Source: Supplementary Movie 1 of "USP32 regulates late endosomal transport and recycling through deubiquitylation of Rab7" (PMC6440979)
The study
The authors work with cultured human cells, mainly the melanoma line MelJuSo, and ask whether and how USP32, an enzyme that removes ubiquitin from proteins, acts in the endosomal system. They deplete, overexpress or mutate it and examine endosomes in fixed and living cells.

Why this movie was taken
It is part of the basic description of USP32 in living cells; no depletion is stated for it. MelJuSo cells ectopically express USP32 tagged with GFP (green), so not every cell need carry it. Lysotracker DeepRed (magenta), added about 30 min before imaging, labels acidified compartments. Single-panel live confocal microscopy with a 63x oil objective, one frame every 5 s, 50 frames, about 4 min in all; no clock is printed. White dashed lines mark cell boundaries and nuclei; they were drawn from the first frame and do not follow later movement. Scale bar 10 µm.

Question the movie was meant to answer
Where is USP32-GFP in the living cell, does its distribution change over time, and how does it relate to the acidified compartments?

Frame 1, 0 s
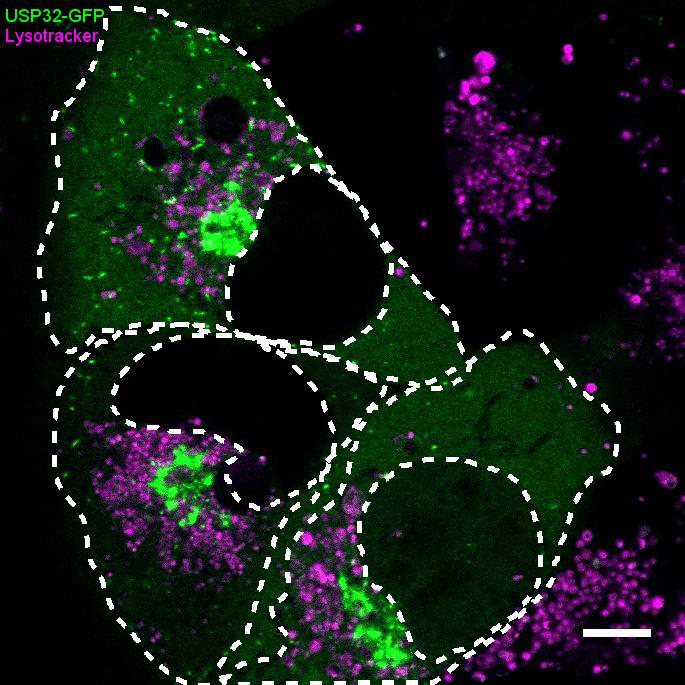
USP32-GFP is concentrated beside the nucleus in each of the three outlined MelJuSo cells, as a dense, lobed, ribbon-like structure. This is probably the Golgi/trans-Golgi network, where other work places USP32 (PMC10485055), although no Golgi marker is present to prove it. USP32 removes ubiquitin from proteins, and its C-terminal end carries a predicted lipid-anchoring motif that could hold it on membranes. A dimmer pool fills the cytoplasm. It is nearly absent from the nuclei of the upper and lower-left cells, but over the right-hand cell's nucleus it keeps about 60% of its cytoplasmic level, either a real nuclear pool or cytoplasm above or below the nucleus. Small dots and short rods are scattered toward the periphery, most clearly in the upper cell; these could be transport carriers or endosomes.

Lysotracker accumulates in acidic lumens, marking late endosomes and lysosomes. In MelJuSo cells, an ER-based tether normally gathers such organelles into a quiet perinuclear cloud while releasing some for fast microtubule transport (PMC4930482). Here the cloud surrounds the USP32-rich structure but is largely separate from it; in the upper cell about a fifth of the smaller USP32 spots overlap acidic vesicles. Neighbouring cells without detectable USP32-GFP also have clustered acidic vesicles, so clustering does not require the construct.

The large dark vacuoles in the upper cell are probably swollen, weakly acidic compartments. The following frames will test whether the peripheral USP32 structures move, and whether they meet or exchange with acidic organelles.

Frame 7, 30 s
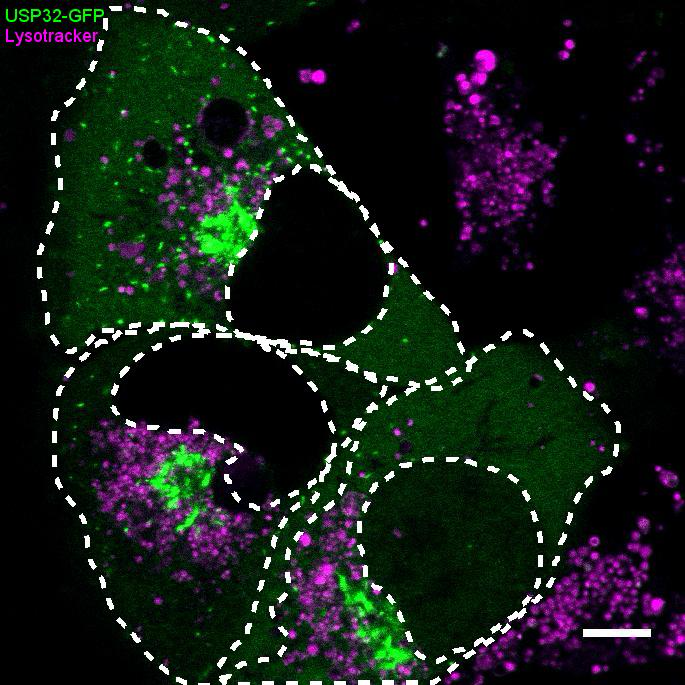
The upper cell keeps its main USP32 store in place while continually moving small USP32-bearing structures around it. The juxtanuclear ribbon holds its position and overall shape in all three cells, changing only in its fine lobes, as expected of a Golgi/TGN-like organelle that persists while its membranes remodel. The peripheral dots and short rods, in contrast, take up a new arrangement almost every 5 s. This favours mobile carriers or tubular endosomes, probably driven by microtubule motors, although some will also drift through the focal plane. The sampling is too sparse to follow most of them or show that any bud from the ribbon.

The acidic vesicles are slower: most jostle within the perinuclear cloud, and only scattered ones clearly change place. In the upper cell about a quarter of those outside the ribbon carry a USP32 spot at any one time, including one near the cell's margin at 30 s. Places only 1–2 µm away carry one far less often, about 3%, so USP32 meets these vesicles more than chance crowding in the plane would give. The share does not build up, which fits repeated short contacts, perhaps to reach ubiquitylated proteins on them, rather than stable recruitment. Bright acidic vesicles that appear outside the outlined cells from 20 s probably moved or came into focus.

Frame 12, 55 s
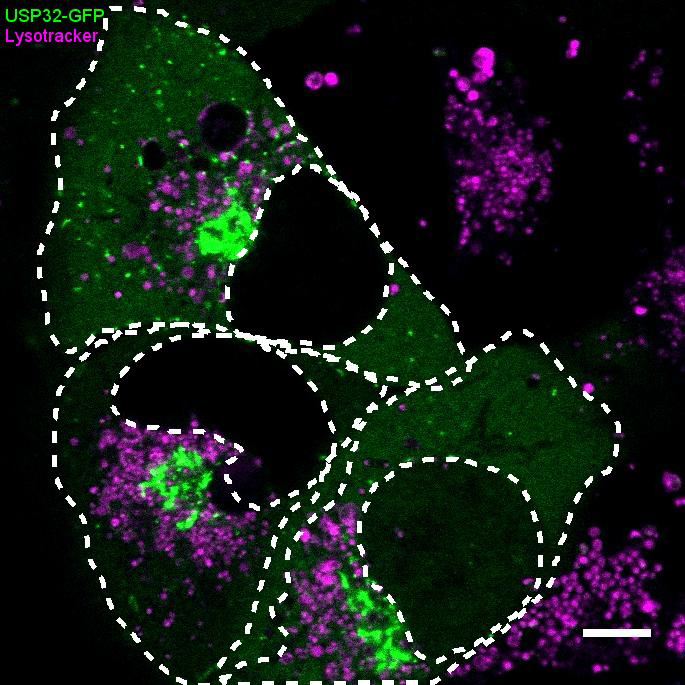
USP32's two membrane-associated pools keep their different dynamics through this interval: the juxtanuclear store stays anchored while the small peripheral structures keep rearranging. In the upper cell the ribbon's lobes shift around a small internal gap, but it neither disperses nor visibly depletes, consistent with Golgi/TGN remodelling at steady state.

From about 45 s, more USP32 appears as short, elongated elements in the narrow cytoplasm between the large vacuole and the nucleus, interleaved with acidic vesicles. These may be tubular endosomes or TGN carriers funnelled through this corridor, though tilting into the focal plane could also lengthen them. A USP32 rod beside the smaller vacuole is seen from 45 to 55 s, longer than most peripheral spots can be followed, so it may be docked there; nothing shows fusion.

The acidic cloud still jostles in place without gaining USP32. In a neighbour lacking detectable USP32-GFP, two large acidic vesicles creep together by 1–2 µm, showing that slow lysosomal movement does not need the construct.

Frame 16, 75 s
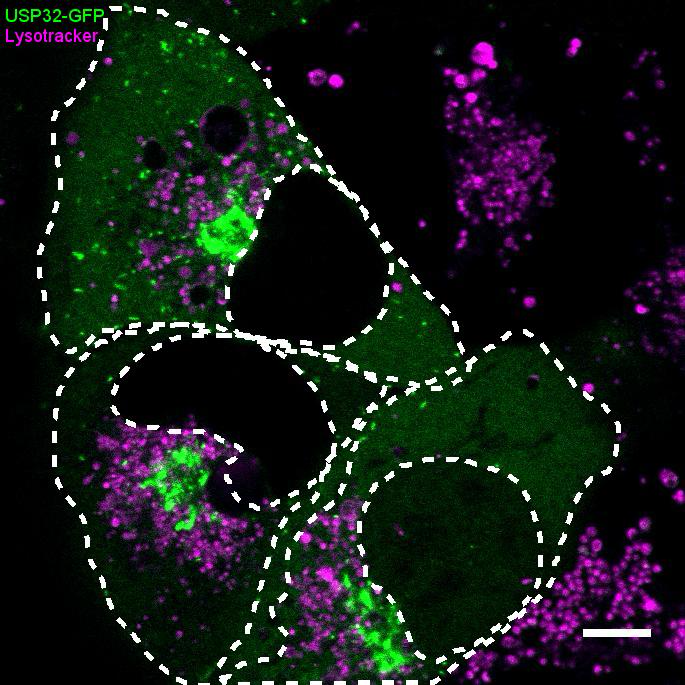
The upper cell goes on rearranging its endosomal system around a fixed USP32 store. The ribbon stays beside the nucleus, with only a faint fringe of USP32 above it changing shape. The USP32 rod beside the smaller vacuole is gone by 60 s, so any docking was brief or it left focus. Nearby, one USP32 spot overlaps an acidic vesicle from 55 to 70 s and is weaker by 75 s. This outlasts most overlaps and may be a real but temporary contact; other acidic vesicles do not steadily gain USP32.

Below the ribbon, a new vacuole lacking both labels becomes visible at about 65–70 s and is clear by 75 s, bordered by acidic vesicles. It may have swollen or fused, but moving into focus explains such a rapid appearance equally well. A larger, irregular acidic compartment becomes more compact and creeps about 1.5 µm toward the nucleus, possibly drawn by dynein, without visibly acquiring USP32. From about 65–70 s a smaller acidic vesicle lies against its underside and keeps its place there, so the two may be tethered; they do not fuse.

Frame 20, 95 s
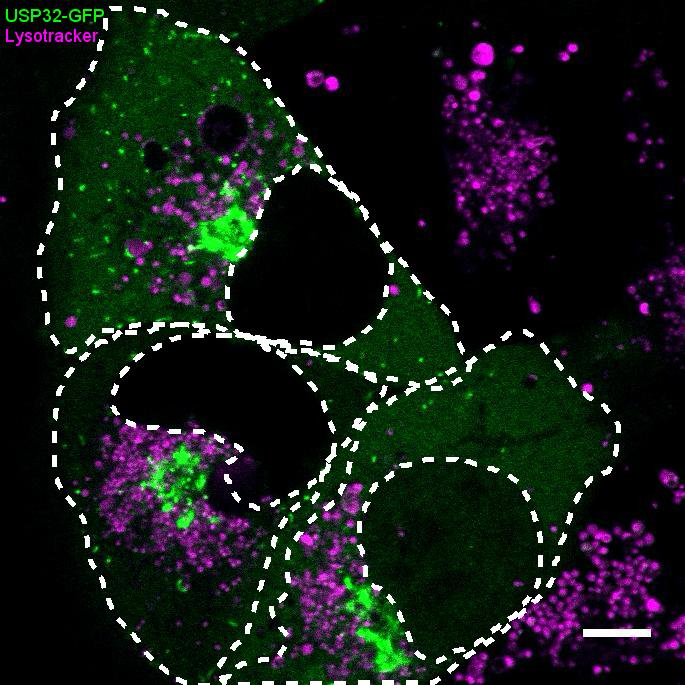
The upper cell now moves acidic organelles outward as well as inward, while its USP32 store stays beside the nucleus. One acidic vesicle near the lower margin appears to travel about 7 µm outward, mostly from 80 to 95 s. If it is the same vesicle, roughly 0.5 µm/s suits kinesin-driven microtubule transport, and it gains no visible USP32. The larger acidic compartment reverses its earlier creep, shifting about 1 µm outward and looking rounder; opposing motors could explain this. USP32 now touches it: a spot at 90 s, then a crescent along its outer edge at 95 s, the first clear contact at this compartment.

USP32 rods line up along the lower edge at 90 s and are gone by 95 s, consistent with carriers on shared tracks. The ribbon's upper fringe is more pronounced from 85 s, but no detachment is visible. At 95 s its outer tip is drawn into a point that overlaps an acidic vesicle. In the lower-left cell, the lobes look more separated, probably local remodelling, and a small USP32 ring appears below the acidic cloud at 95 s, possibly outlining an endosome.

The vacuole below the upper cell's ribbon is gone by 80 s, favouring passage through focus over swelling or fusion.

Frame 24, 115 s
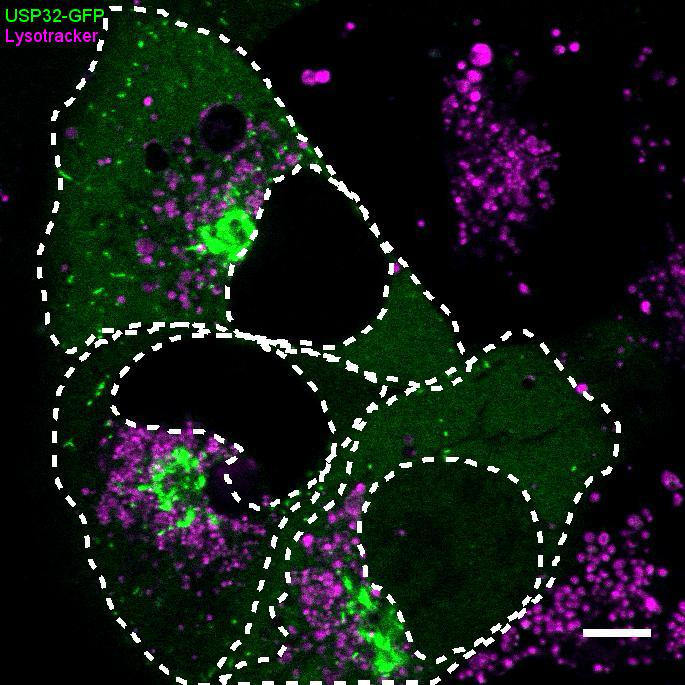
USP32's store in the upper cell is remodelling internally without dispersing. The ribbon's internal gap becomes more obvious by 110–115 s, making it look ring-like, and its upper fringe breaks into fainter spots. This fits Golgi/TGN membranes rearranging or tilting through the focal plane. The outer tip drawn out at 95 s persists, and an acidic vesicle stays at it from 95 to 115 s, with a thin USP32 line extending past the vesicle at 115 s. This could be a TGN tubule at an endosome contact, and it outlasts most overlaps; no fragment can yet be followed leaving.

Peripheral USP32 is more often tubular by 115 s, with longer rods in the lower cytoplasm and a curved element at the left margin. Rods also line up beside the nucleus of the lower-left cell. Tubular endosomes or TGN carriers on microtubules probably explain these shapes. The small ring seen there at 95 s has gone.

USP32 stays at the edge of the larger acidic compartment until 110 s, as an arc at 105–110 s, then is lost by 115 s. This contact of about 20 s is longer than usual but not lasting recruitment. In the neighbour without detectable USP32-GFP, the paired acidic vesicles now abut but stay distinct, so fusion is not shown.

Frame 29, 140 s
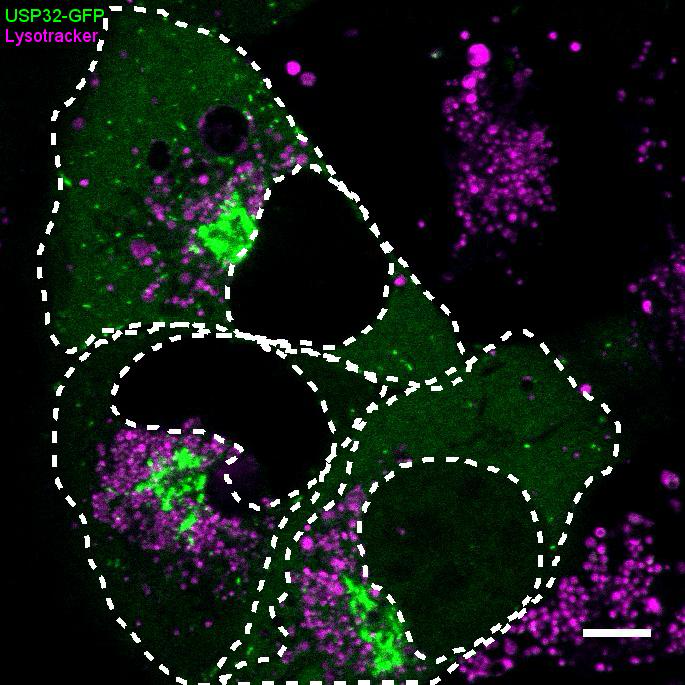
USP32's main store in the upper cell partly reverses its recent change: the ring-like gap narrows from 120 s, and by 140 s the structure is a compact, lobed mass in the same place beside the nucleus. The ring was therefore a passing configuration, from membrane remodelling or tilt through focus, not the start of fragmentation. Its upper fringe now persists from about 125 s, reaching among the acidic vesicles with several overlaps. This may mark a zone of TGN–endosome contact, although crowding is hard to exclude so close to the ribbon, and most acidic vesicles still lack USP32.

At the ribbon's outer tip the acidic vesicle remains until 125 s, about 30 s of contact in all. Small USP32 pieces lie beyond it from 120 s, apparently separate from the ribbon. A tubule that broke up would leave these, but so would passing carriers.

The long peripheral rods thin out in the lower cytoplasm; the few spots and rods beyond the nucleus come and go as before.

Below the ribbon, acidic vesicles form short rows by 135–140 s, perhaps along shared microtubules. The vacuole lost there at 80 s shows again around 125–135 s, so it had lain outside the focal plane. The neighbour's paired vesicles look single at 120 s but are two again by 130 s, the weaker one blurred at 125 s: it left focus and returned, without fusion.

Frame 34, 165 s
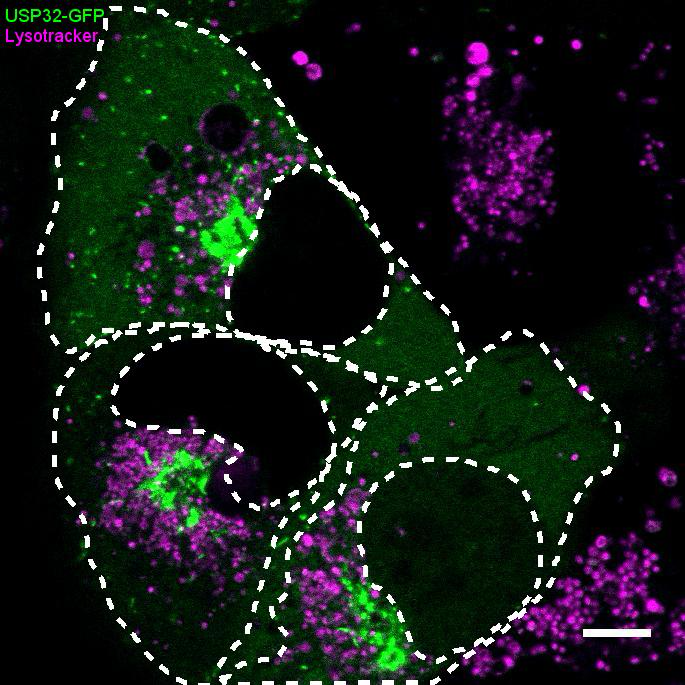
The upper cell's anchored USP32 store keeps reshaping at its edge. From 155 s the ribbon's upper side draws into a point and its internal gap reopens as a slit. At 160 s a thin USP32 line lies just above the point, among the acidic vesicles, leaving shorter pieces by 165 s. A TGN tubule extending and breaking up would look like this, but so would a separate tubular endosome passing through focus, and no release can be followed.

Beside the cloud, a USP32 rod lies end to end with an acidic vesicle from 150 to 165 s, and the two shift together by about 1 µm. Such joint movement is better evidence of a physical contact than overlap alone. A USP32 spot sits on the larger acidic compartment at 145 s and is gone by 150 s, another short contact, while several small acidic vesicles stay gathered against that compartment's underside. An acidic vesicle settles against the smaller vacuole from about 155 s; this may be docking, but fusion is not visible.

In the lower-left cell, USP32 forms a looser loop around 150–155 s, then a lobed mass again, so transient ring shapes are not unique to the upper cell. The neighbour's paired acidic vesicles creep about 1.5–2 µm together yet stay distinct, suggesting tethering or shared cytoplasmic flow.

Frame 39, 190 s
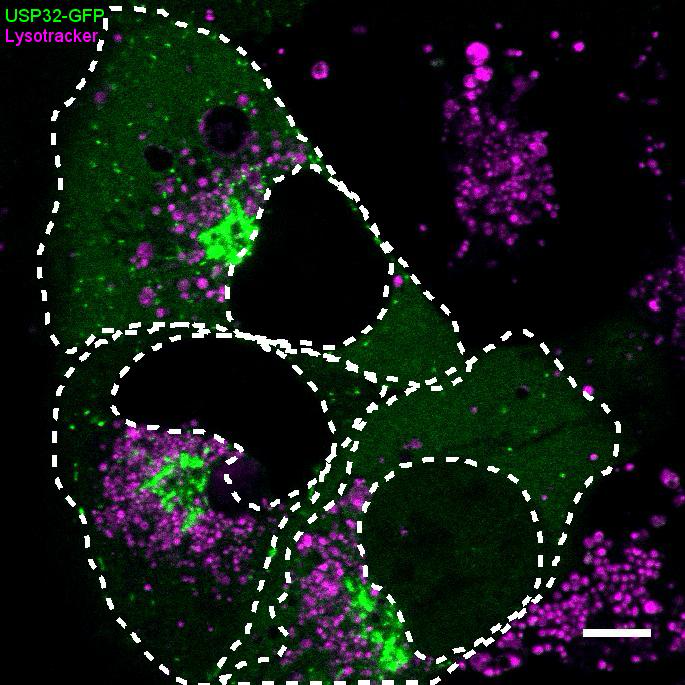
The lower-left cell is now the one whose USP32 store remodels most clearly. The lobe below the main mass, compact and nearly separate at 165-175 s, stretches into a strand that appears joined to the mass by 185-190 s, and a rod on the nuclear side of the store fades by 180 s. Golgi/TGN elements extending and reconnecting would do this, though tilt through focus could too. The acidic vesicles packed around the store still do not take on USP32.

In the upper cell the ribbon stays anchored, but its upper point narrows into a strand about 3 µm long that reaches among the acidic vesicles from about 170 s and is still there at 190 s. Lasting several frames, it is probably a TGN extension rather than a passing carrier. Short-lived spots surround it, and none can be followed away. The acidic vesicle on the far side of the nucleus is steady from 170 s; it has been seen there since the start, dipping briefly at 165 s, so acidic organelles can stay parked away from the cloud.

In the neighbour lacking detectable USP32-GFP, the pair of acidic vesicles ends without fusion. At 170 s the brighter member draws apart, and by 175 s it has left the field or focal plane; the remaining one keeps the same ring-like look it already had while paired.

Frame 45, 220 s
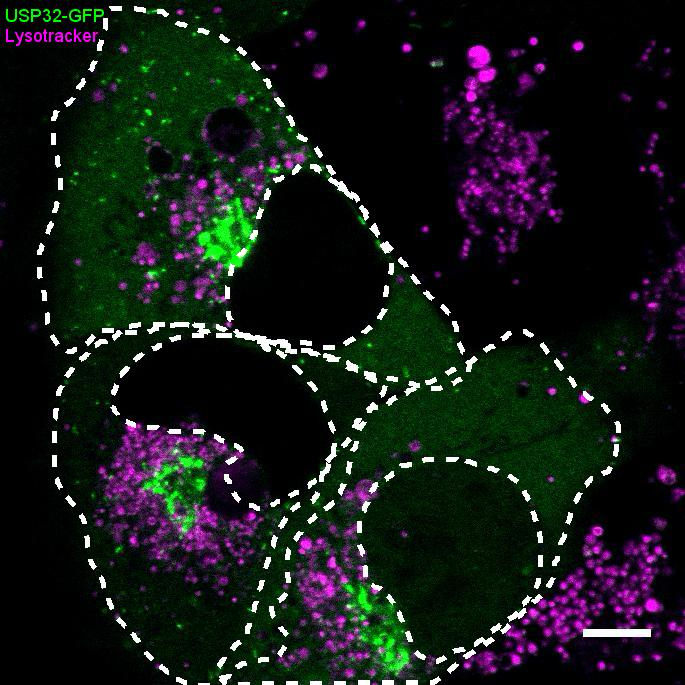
The lower-left cell keeps opening up its USP32 store without dispersing it. The strand that joined the main mass by 190 s remains, and by 220 s the lobes border a dim centre, forming a loose loop. A similar loop came and went around 150 s, so this is probably recurrent Golgi/TGN remodelling or tilt through focus rather than progressive change. Short USP32 rods appear near this cell's edges at 195-200 s and are mostly gone within a frame or two, as expected of fast carriers or tubular endosomes.

The upper cell's store opens up at the same time: its internal gap widens, so that it looks ring-like again by 215-220 s, rounded lobes stand out on its outer side, and the upper strand still projects. Its ring shape is thus recurrent too. USP32 elements return beside the larger acidic compartment at 205 s and again at 215-220 s. Repeated encounters at one site suggest a frequented transport route or contact zone, but the compartment does not acquire a lasting USP32 coat.

The acidic vesicle beyond this cell's nucleus is bright at 205 s and dims at 215-220 s; having dimmed and recovered before, it has probably slipped partly out of focus. The neighbour's remaining vesicle also dims and loses its ring appearance, likely for the same reason.

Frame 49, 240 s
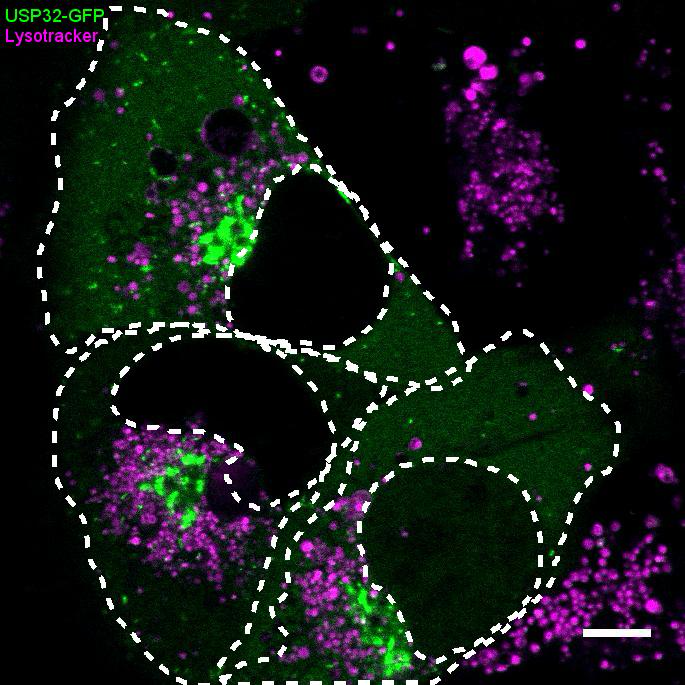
The lower-left cell reverses its latest USP32 rearrangement: the strand below the main mass is still drawn out at 225 s, but by 230 s it has become a compact lobe with a gap above it, and it stays so through 240 s. This resembles its 165-175 s arrangement, supporting reversible Golgi/TGN remodelling, though a link outside the focal plane could remain. The surrounding acidic cloud still does not acquire USP32.

In the upper cell the store's central gap is now at its clearest, with separate outer lobes and the upper strand still in place, yet its total area is almost unchanged since the start: it reshapes rather than shrinks. USP32 rods lie beside the larger acidic compartment until 230 s, then become smaller and sparser, so even this longer encounter does not become lasting recruitment. Short USP32 elements keep coming and going along the far margin of the nucleus, as they have since about 165 s.

The acidic vesicle outside the upper cell, probably the neighbour's single one, is ring-like again from 230 s. A changing section through a vesicle with poorly labelled contents could explain this. The vesicle beyond the upper cell's nucleus also recovers from 225 s.

After four minutes, USP32 retains an anchored juxtanuclear store and a mobile peripheral pool, with contacts on acidic organelles that recur but seldom last.

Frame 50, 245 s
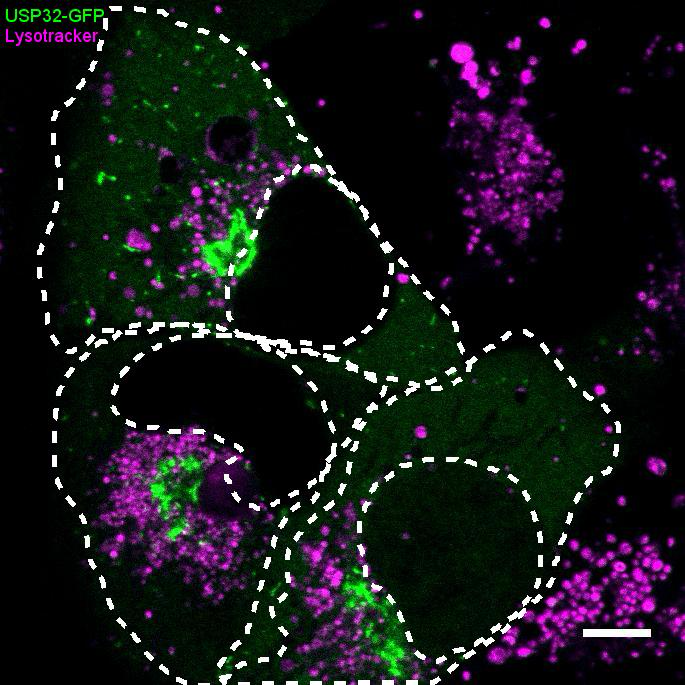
The cells keep the same two USP32 pools, but this last step cannot be read as a sudden 5 s response. Nearly every organelle changes at once in all the cells, including neighbours without detectable USP32-GFP. Their acidic clouds shift by more than 1 µm and differ from the previous frame as much as frames four minutes apart normally do, while diffuse USP32 drops by about a quarter in both the upper and right-hand cells. A gap in time, a change in focal plane, or both explains this better than a burst of transport or a loss of protein.

In the upper cell, the USP32 store lies about 1.5 µm from its last position, still beside the nucleus, and appears as thin, angular bands around an open centre. This continues its ring-like phase and probably shows Golgi/TGN elements in another section. USP32 edges one side of the larger acidic compartment again, without filling or surrounding it, consistent with recurrent contact at the membrane. A branched USP32 element near the left margin is probably a tubular endosome or TGN carrier, while the element along the far nuclear margin is gone.

The acidic clouds remain clustered and still largely separate from USP32, so the steady-state organization holds.

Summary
In these MelJuSo cells, USP32-GFP occupies a juxtanuclear, Golgi/TGN-like store, a mobile set of peripheral dots and rods, and a diffuse cytoplasmic pool. That pool is nearly absent from two nuclei but about 60% of cytoplasmic level over the right-hand one. The store stays beside the nucleus for four minutes while its membranes rearrange reversibly. In the upper cell it looks ring-like at 110–115 s, compact by 140 s and ring-like again from about 215 s, with little change in area, and a 3 µm strand projects from it from about 170 s. In the lower-left cell a lobe joins the main mass by 190 s, the store looks looped at 220 s, and the lobe is separate again by 230 s. Peripheral USP32 elements rearrange almost every frame, probably as carriers or tubular endosomes on microtubules, but no release from the store could be followed. Acidic late endosomes and lysosomes mostly jostle in a perinuclear cloud around the store. One appears to run about 7 µm outward at 80–95 s, without visible USP32. Contacts with USP32 are more frequent than chance but mostly brief, and do not build up. The abrupt change at 245 s is probably a focal shift or time gap.

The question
The movie answers this largely, except for identities. It clearly shows USP32-GFP beside the nucleus, in scattered mobile structures and in the cytoplasm, throughout (0, 75, 140, 190 and 245 s). Overall distribution is steady; local arrangement changes continually. USP32 lies next to acidic compartments, intermingled at the borders. In the upper cell about 15–25% of acidic vesicles outside the ribbon carry a USP32 spot at any time, against 2–3% for positions 1–2 µm away and 1–3% apparent signal in a cell without the construct. Most overlaps (about 86%) are seen in a single frame; longer ones include the ribbon tip (95–125 s), the larger compartment (90–110 s) and a rod that shifts with its vesicle (150–165 s). Chance overlap in the plane therefore cannot explain them, but a confocal section still cannot prove membrane contact, and 5 s sampling misses fast encounters. The Golgi/TGN and endosomal identities remain inferred: the study's companion TGN46-GFP movie shows a similar juxtanuclear structure ringed by acidic organelles, but in other cells. Ectopic expression may alter the native distribution.

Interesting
USP32 returns repeatedly to the edge of one larger acidic compartment in the upper cell (90–110, 145, 205–230 and 245 s), and small acidic vesicles stay gathered against it from about 65 s to 240 s. This may be a membrane contact, tethering or delivery site. Confidence is low to moderate, since only one compartment shows it. Fast volumetric imaging with retromer, Rab7 and TGN markers, compared against randomised positions, would test it.

A large, weakly Lysotracker-positive vacuole fills the nuclear indentation of the lower-left cell and looks brighter at 245 s. It could be a swollen endolysosome pressing on the nucleus. Its presence is fairly certain, but the brightening coincides with the jump in that frame and may only reflect focus. Ratiometric pH imaging in z-stacks, with LAMP1 and nuclear-envelope markers, would help.

The upper cell has about 6 peripheral USP32 spots per 100 µm² of section, the right-hand cell about 1, although their diffuse cytoplasmic pools are similarly bright. Carrier production or USP32's membrane attachment may vary between cells. Confidence is high for the difference in this plane, low for its cause. Endogenously tagged USP32, counted through whole cell volumes, and a mutant lacking the predicted lipid anchor would test this.

